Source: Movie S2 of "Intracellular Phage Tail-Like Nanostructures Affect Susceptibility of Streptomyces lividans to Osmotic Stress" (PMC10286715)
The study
The authors study phage tail-like particles (SLPs) made by the filamentous soil bacterium Streptomyces lividans. They compare the parental strain with mutants lacking SLP genes, on ordinary medium and under high osmolarity. Streptomyces grows first as substrate mycelium, and can later form aerial mycelium and then spores.

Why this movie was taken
It shows the parental strain, TK23, with its SLP genes intact; a separate movie shows a mutant. Spores (adjusted to about 100 per plate) were put on solid mannitol soy flour medium with 10% (wt/vol) sucrose, precultured for 2 days, then filmed as whole colonies at low magnification, the plate held at about 30°C. The image is in natural colour, with no fluorescent marker or stain mentioned; one panel with many colonies. The printed clock starts at 0 and reads 1 day 20 h (44 h) in the last frame; 45 frames, so about 1 h apart. Scale bar 2,000 µm.

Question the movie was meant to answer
How do the size, surface and appearance of parental-strain colonies change over time on high-osmolarity medium?

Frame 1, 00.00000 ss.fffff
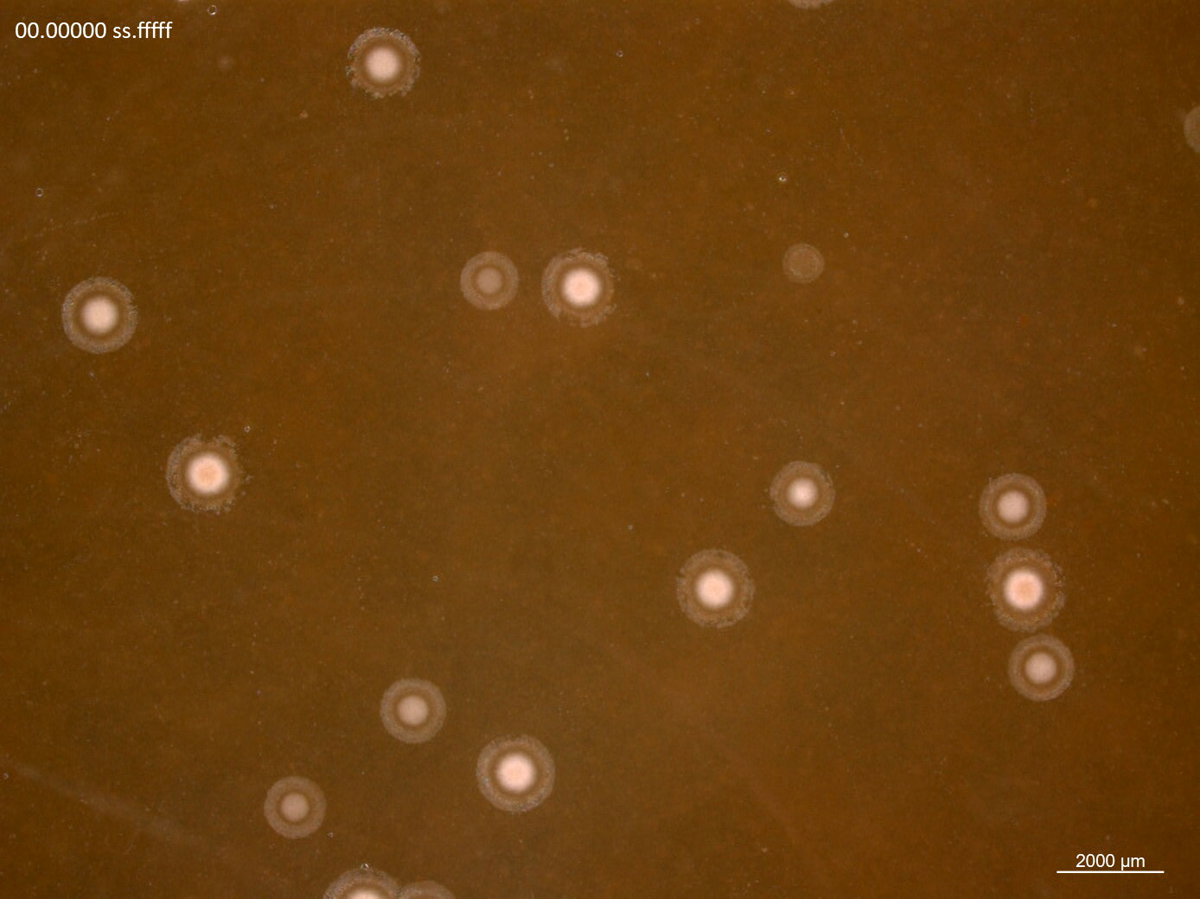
Each disc is a Streptomyces lividans TK23 colony, probably founded by one spore whose germ tubes grew at their tips and branched into substrate mycelium rooted in the agar. Such a colony expands at its rim, so its centre holds the oldest hyphae. In Streptomyces generally, these older hyphae later send up water-repellent aerial hyphae that divide into spores, partly fed by breakdown of the mycelium below. TK23 retains its genes for SLPs, particles resembling the contractile tail of a phage. The 10% sucrose raises external osmolarity, which opposes water uptake and turgor and can alter growth and differentiation, so this movie sets the parental course against which an SLP mutant can be judged.

After two days of preculture, the colonies are established but out of step. The largest, about 1.4 mm across, have a dense pale centre, a thinner surrounding zone and a rough outer rim; smaller ones have dimmer centres, and the smallest, about 0.7 mm, is almost uniformly thin. Central density therefore rises with colony size, probably because some spores germinated later. The pale centres may be thickened substrate mycelium or the first aerial hyphae; without a stain, this magnification cannot separate them, and no mature spore layer is evident.

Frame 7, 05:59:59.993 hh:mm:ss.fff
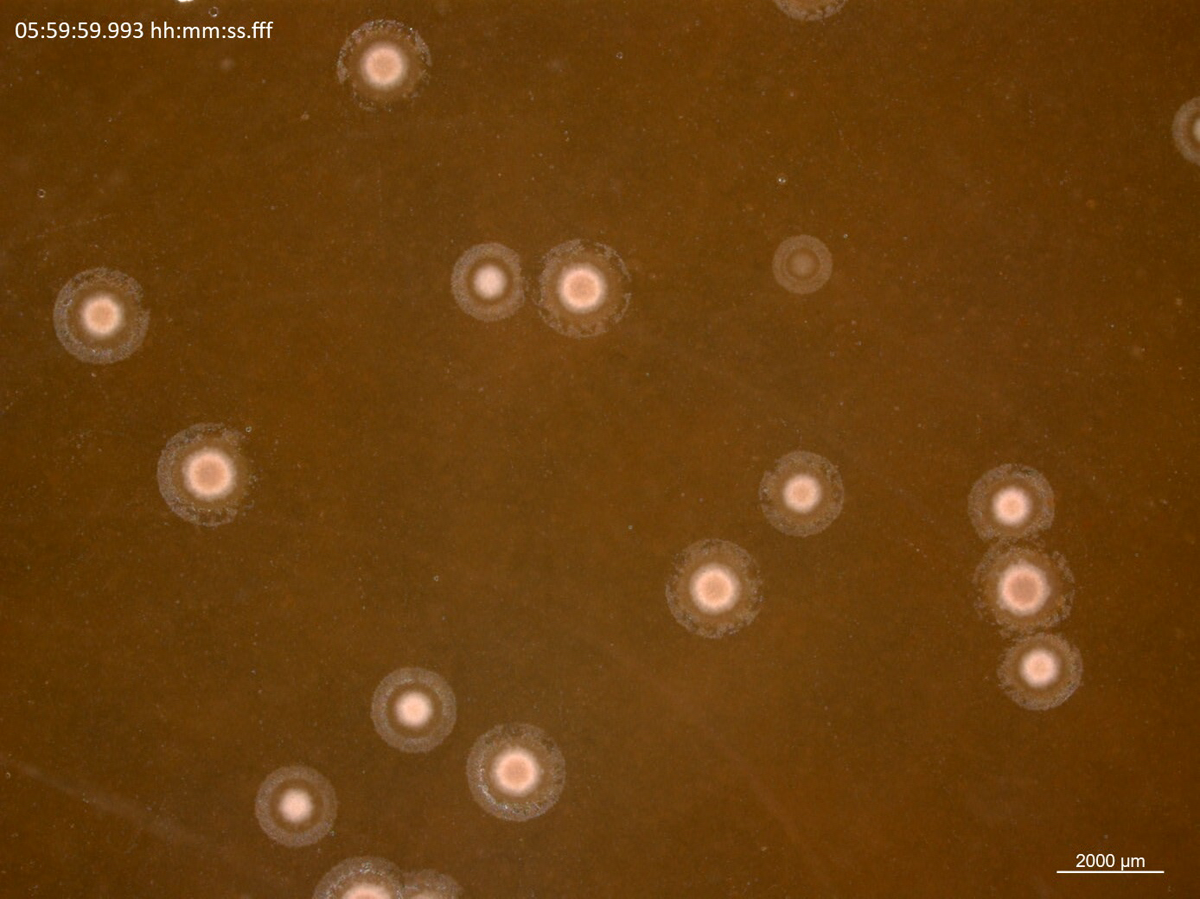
The mycelium keeps extending outward at about the same speed in every colony, while the older centres mature. The largest colonies widen from about 1.4 to 1.8 mm and the smallest from about 0.8 to 1.1 mm, so each rim advances roughly 30 µm per hour. Growth by tip extension in a narrow peripheral zone would give this steady radial gain, and 10% sucrose clearly does not stop it.

The size gap persists and small colonies repeat what larger ones did earlier: their dim centres become dense and pale, and the smallest now has a faint central spot. This supports the staggered-start idea. In the largest colonies the core spreads less than the rim and turns tanner inside a pale ring, so the oldest hyphae are changing state, perhaps through pigment, early aerial growth or ageing. Nothing here identifies SLP activity.

In the row of three, expanding rims now meet or nearly meet, so neighbours may soon limit each other's space and nutrients.

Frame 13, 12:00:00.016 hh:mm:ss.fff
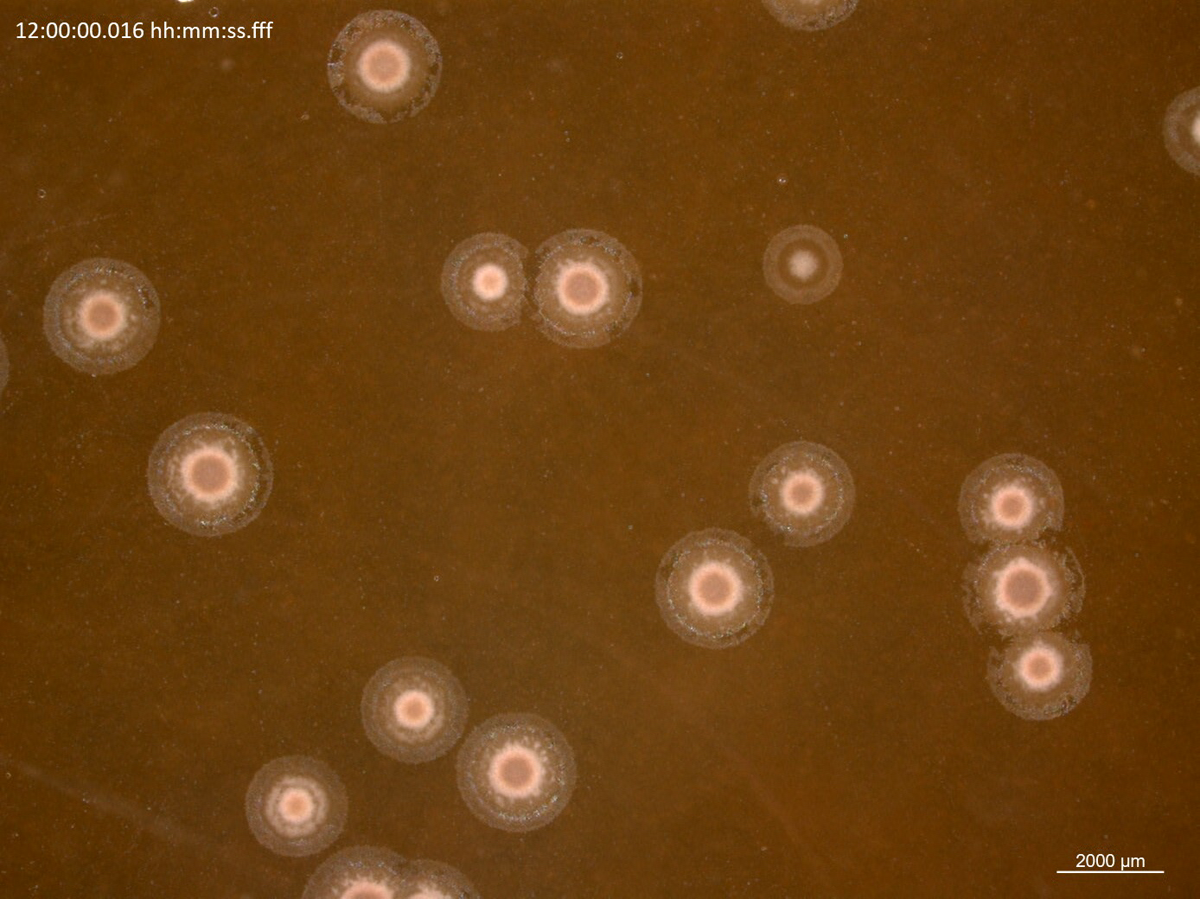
Growth is now being shaped by neighbours: rims stall where they face another colony but keep advancing into open agar. The middle colony of the row of three widens on its free sides from about 1.9 to 2.2 mm yet barely grows toward its neighbours, and the close pair keeps a narrow gap between flattened faces. Shared nutrient depletion or secreted inhibitors could do this; SLP involvement cannot be judged here.

Elsewhere radial extension holds at roughly 30–40 µm per hour, the largest colony reaching about 2.3 mm. A smoother, thin margin now extends past the glinting, rough zone, probably young hyphae in or close to the agar.

Behind it, the mycelium thickens unevenly. Pale patches appear around the cores of larger colonies, and one smaller colony gains a broken ring, perhaps local branching or early aerial tufts. Tan centres broaden and begin appearing in smaller colonies, while the smallest only now forms a pale core, so maturation still follows colony age. No clear spore layer is visible.

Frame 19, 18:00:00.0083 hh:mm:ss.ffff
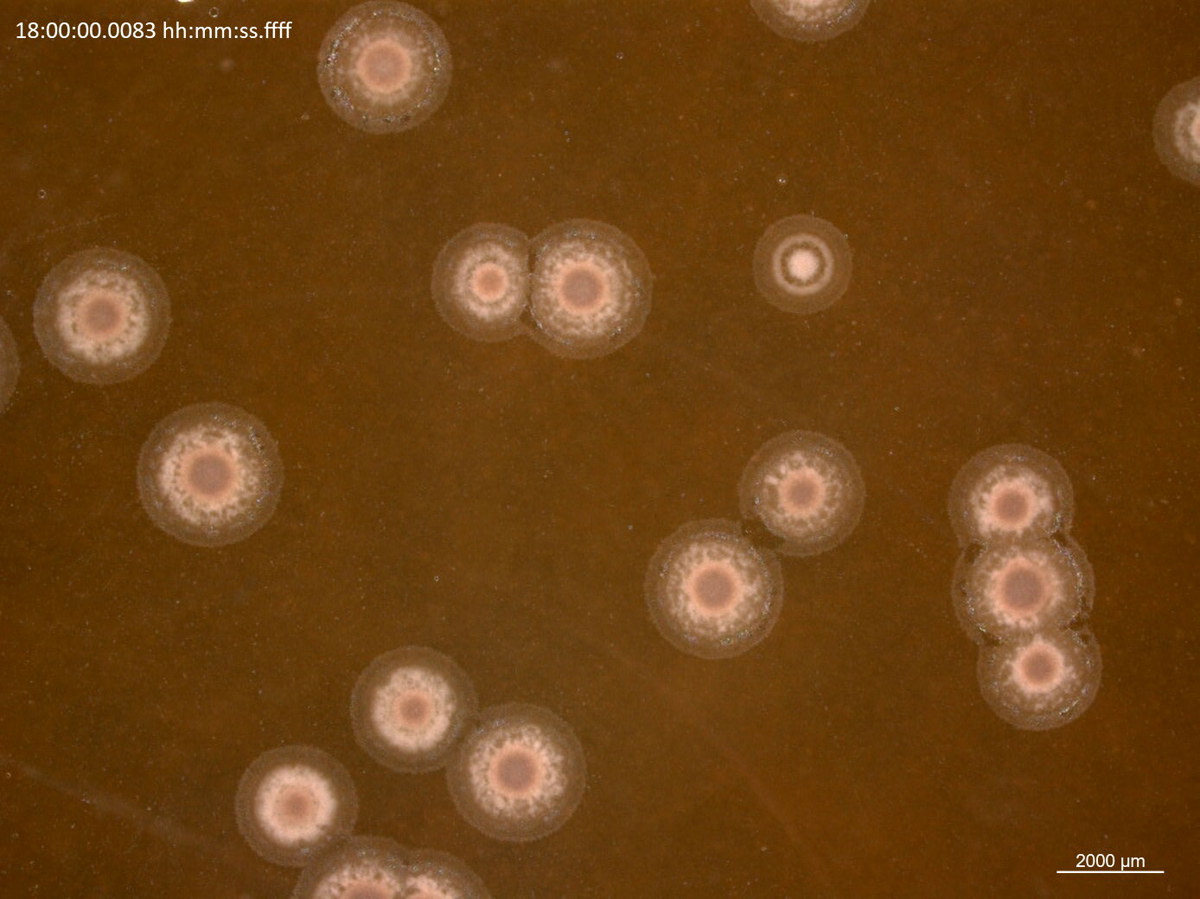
The main event now is a change of state inside mycelium already laid down. In two smaller colonies a broken pale ring, detached from the core, fills inward and joins it within about six hours, while the ring's outer edge widens from about 1.1 to 1.5–1.6 mm across. Once formed, that edge advances at roughly the pace of the rim, about 33 µm per hour. The smallest colony also gains a pale ring detached from its core. The core is therefore not simply spreading: hyphae behind the rim are probably switching locally to dense branching or raising aerial hyphae. The smallest colony's ring lies about where its rim stood at 6 h, implying a lag of about half a day.

In larger colonies, separate pale patches enlarge and partly merge into a lobed belt while tan centres broaden slightly. An aerial mat is now more plausible, but no mature spore layer is evident.

More neighbours now touch, with flattened faces or narrow seams rather than free intermingling, so contact still limits spread on 10% sucrose.

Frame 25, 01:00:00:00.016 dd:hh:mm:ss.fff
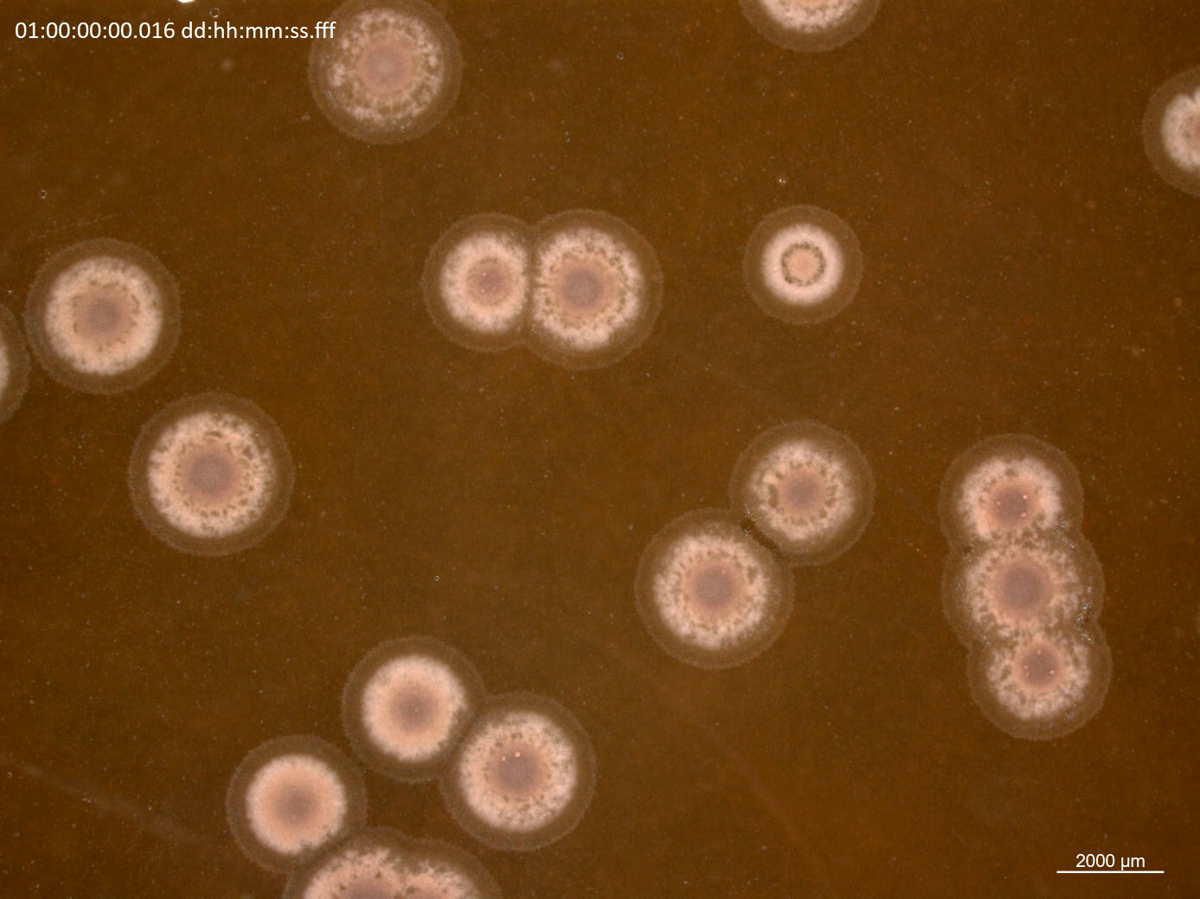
The switch seen earlier in patches has now become an organised wave: hyphae laid down about half a day ago turn dense and pale together. The lobed belts of the larger colonies join into continuous bands, and the largest colony's band now ends at about 2.4 mm, near where its rim lay at 12 h. The rim itself has reached about 3.1 mm, still gaining roughly 30 µm per hour. The smallest colony shows a similar lag as its ring widens outward, so hyphal age or local conditions probably set the timing more than colony size does.

Behind the front, thin gaps persist between band and core, sharpest as a speckled ring in the smallest colony, suggesting that some older hyphae missed the switch. Cores turn broader and duller, consistent with aerial mycelium maturing, though spores cannot be resolved. Margins lose most of their glints, so the surface is probably becoming drier or smoother, while a few bright points on some centres may be exuded droplets.

Touching colonies still keep seams, and the band is patchier there in the row of three, so contact may also restrain maturation.

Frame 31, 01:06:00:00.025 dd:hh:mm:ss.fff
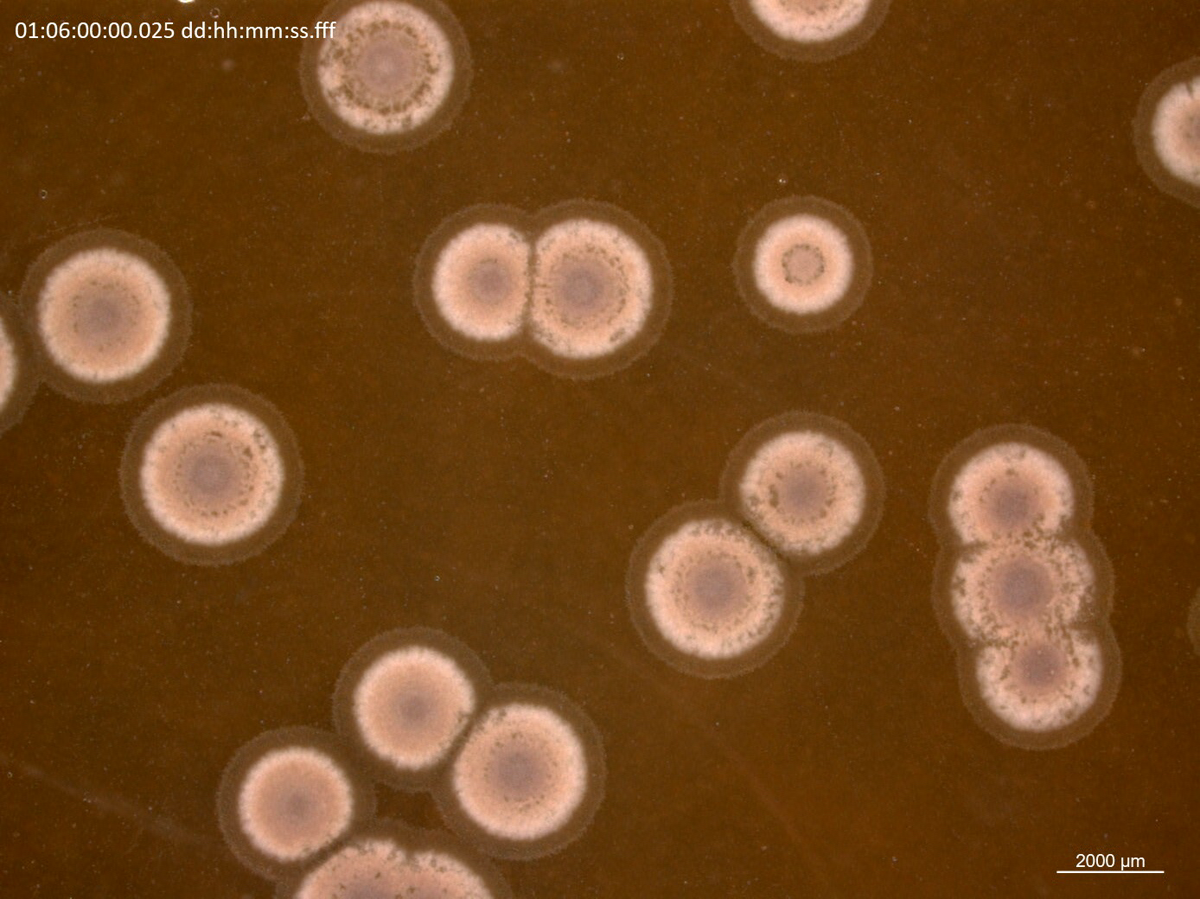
The colonies have settled into a two-zone pattern that moves outward together: a thin young margin, then mycelium that has become dense and pale. The largest colony widens from about 3.1 to 3.4 mm and its pale zone from about 2.4 to 2.7 mm; the smallest adds about 0.3 mm to both. Free margins in both are about 0.35 mm wide, matching a half-day lag at 25–30 µm per hour. This supports hyphal age or distance from the growing edge as the trigger, with aerial hyphae the likeliest pale material.

Behind the front, patches join into a nearly continuous mat and many gaps shrink, including the smallest colony's speckled ring. Some older hyphae I described as missing the switch were therefore probably only delayed.

Larger cores stay duller and grade into the tanning inner band, consistent with maturation, but spores remain unresolved. Seams persist between neighbours, and the middle colony of the row of three keeps the patchiest mat, so crowding probably still restrains development.

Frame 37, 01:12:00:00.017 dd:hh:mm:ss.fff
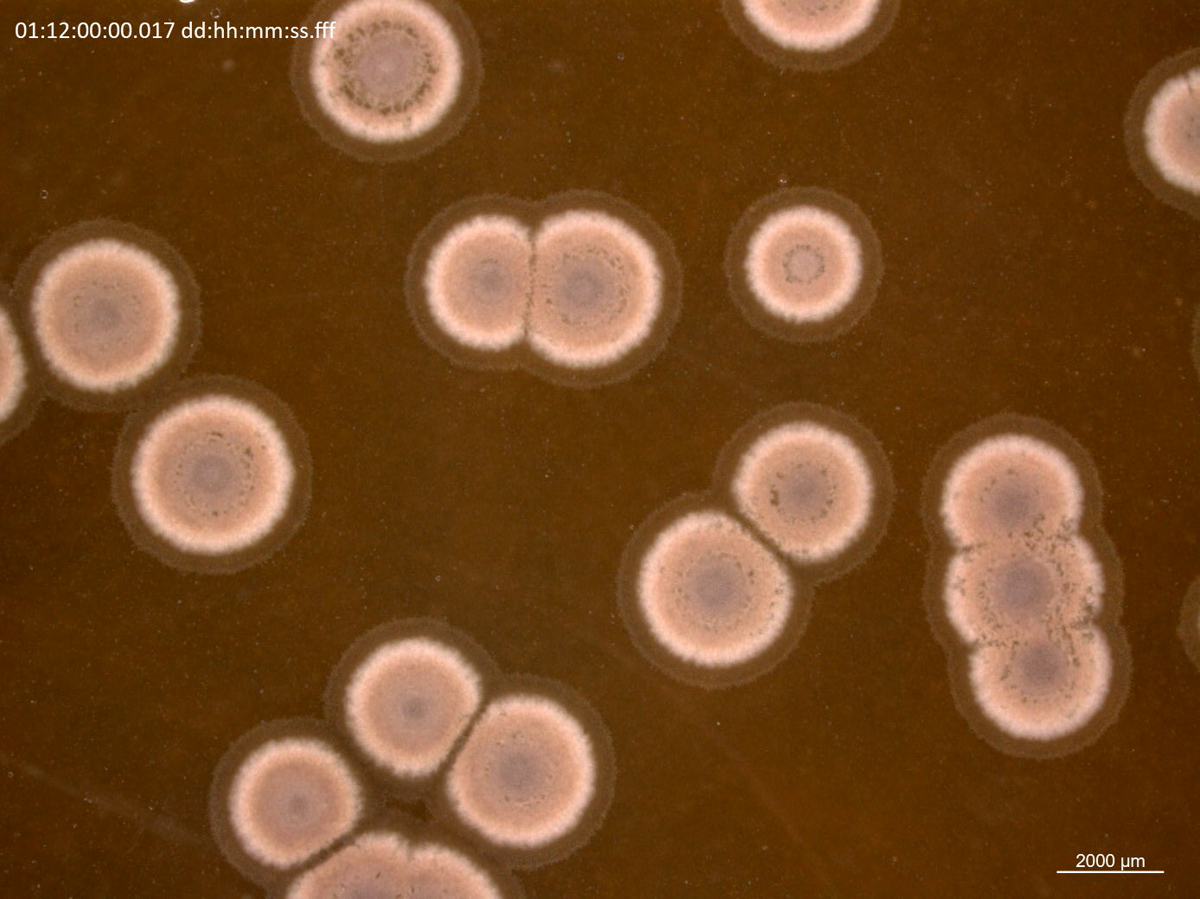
The aerial-like mat is now forming more evenly: newly converted hyphae make an almost unbroken, bright fringe, where six hours ago many colonies converted in flecks. Rim and fringe still travel together. The largest colony widens from about 3.4 to 3.8 mm and its mat from about 2.6 to 3.0 mm, leaving a margin near 0.4 mm, so the spacing between growth and conversion holds. Behind the fringe, the mat dulls to tan, probably as aerial hyphae age, leaving the brightest surface youngest. The grey-mauve cores barely enlarge and still cannot be called spores.

Filling is incomplete. The middle colony of the row of three closes many gaps on its free sides but stays speckled along its seams, so crowding probably delays the mat locally. Around older cores, holes in the smallest colony's ring and in the largest colony keep shrinking slowly, which fits delayed conversion. One large colony with a sparser inner mat differs: its broad ring of holes has stopped changing, so some hyphae there may never convert, or may have died back.

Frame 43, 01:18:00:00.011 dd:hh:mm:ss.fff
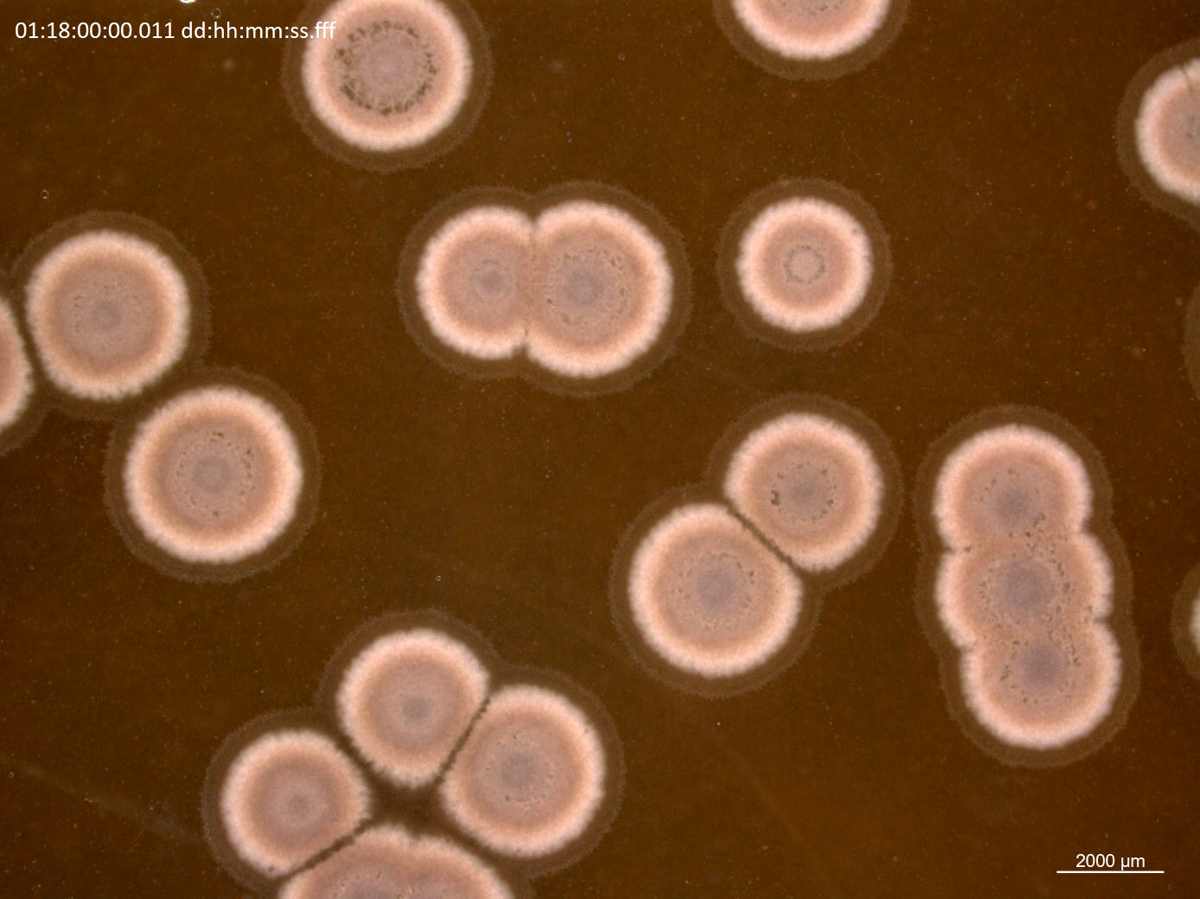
Maturation is now the clearest change: the inner mat dulls broadly while its edge keeps converting young hyphae. In the largest colony the rim widens from about 3.8 to 4.1 mm and the mat from about 3.0 to 3.3 mm, so spread remains near 28 µm per hour. A dull inner disc now contrasts with the bright fringe and reaches roughly to where the mat ended at 24 h. Mycelium there was brightest at about 30 h, so aerial-like hyphae dull within about half a day of whitening. The fringe stays bright although the bare agar darkens, so dimmer exposure alone does not explain this. In Streptomyces, spores commonly gain grey pigment, so early sporulation is plausible, but ageing or wetting could also dull the mat.

The close pair's mats now join across most of their seam, and the row of three also fills further, so contact there delayed the mat more than it blocked it. Other neighbours still keep dark, mat-free gaps, probably where local depletion or inhibition persists. The smallest colony's ring keeps closing, but the sparse-mat colony's broad ring of holes does not, supporting lasting failure or dieback there alone.

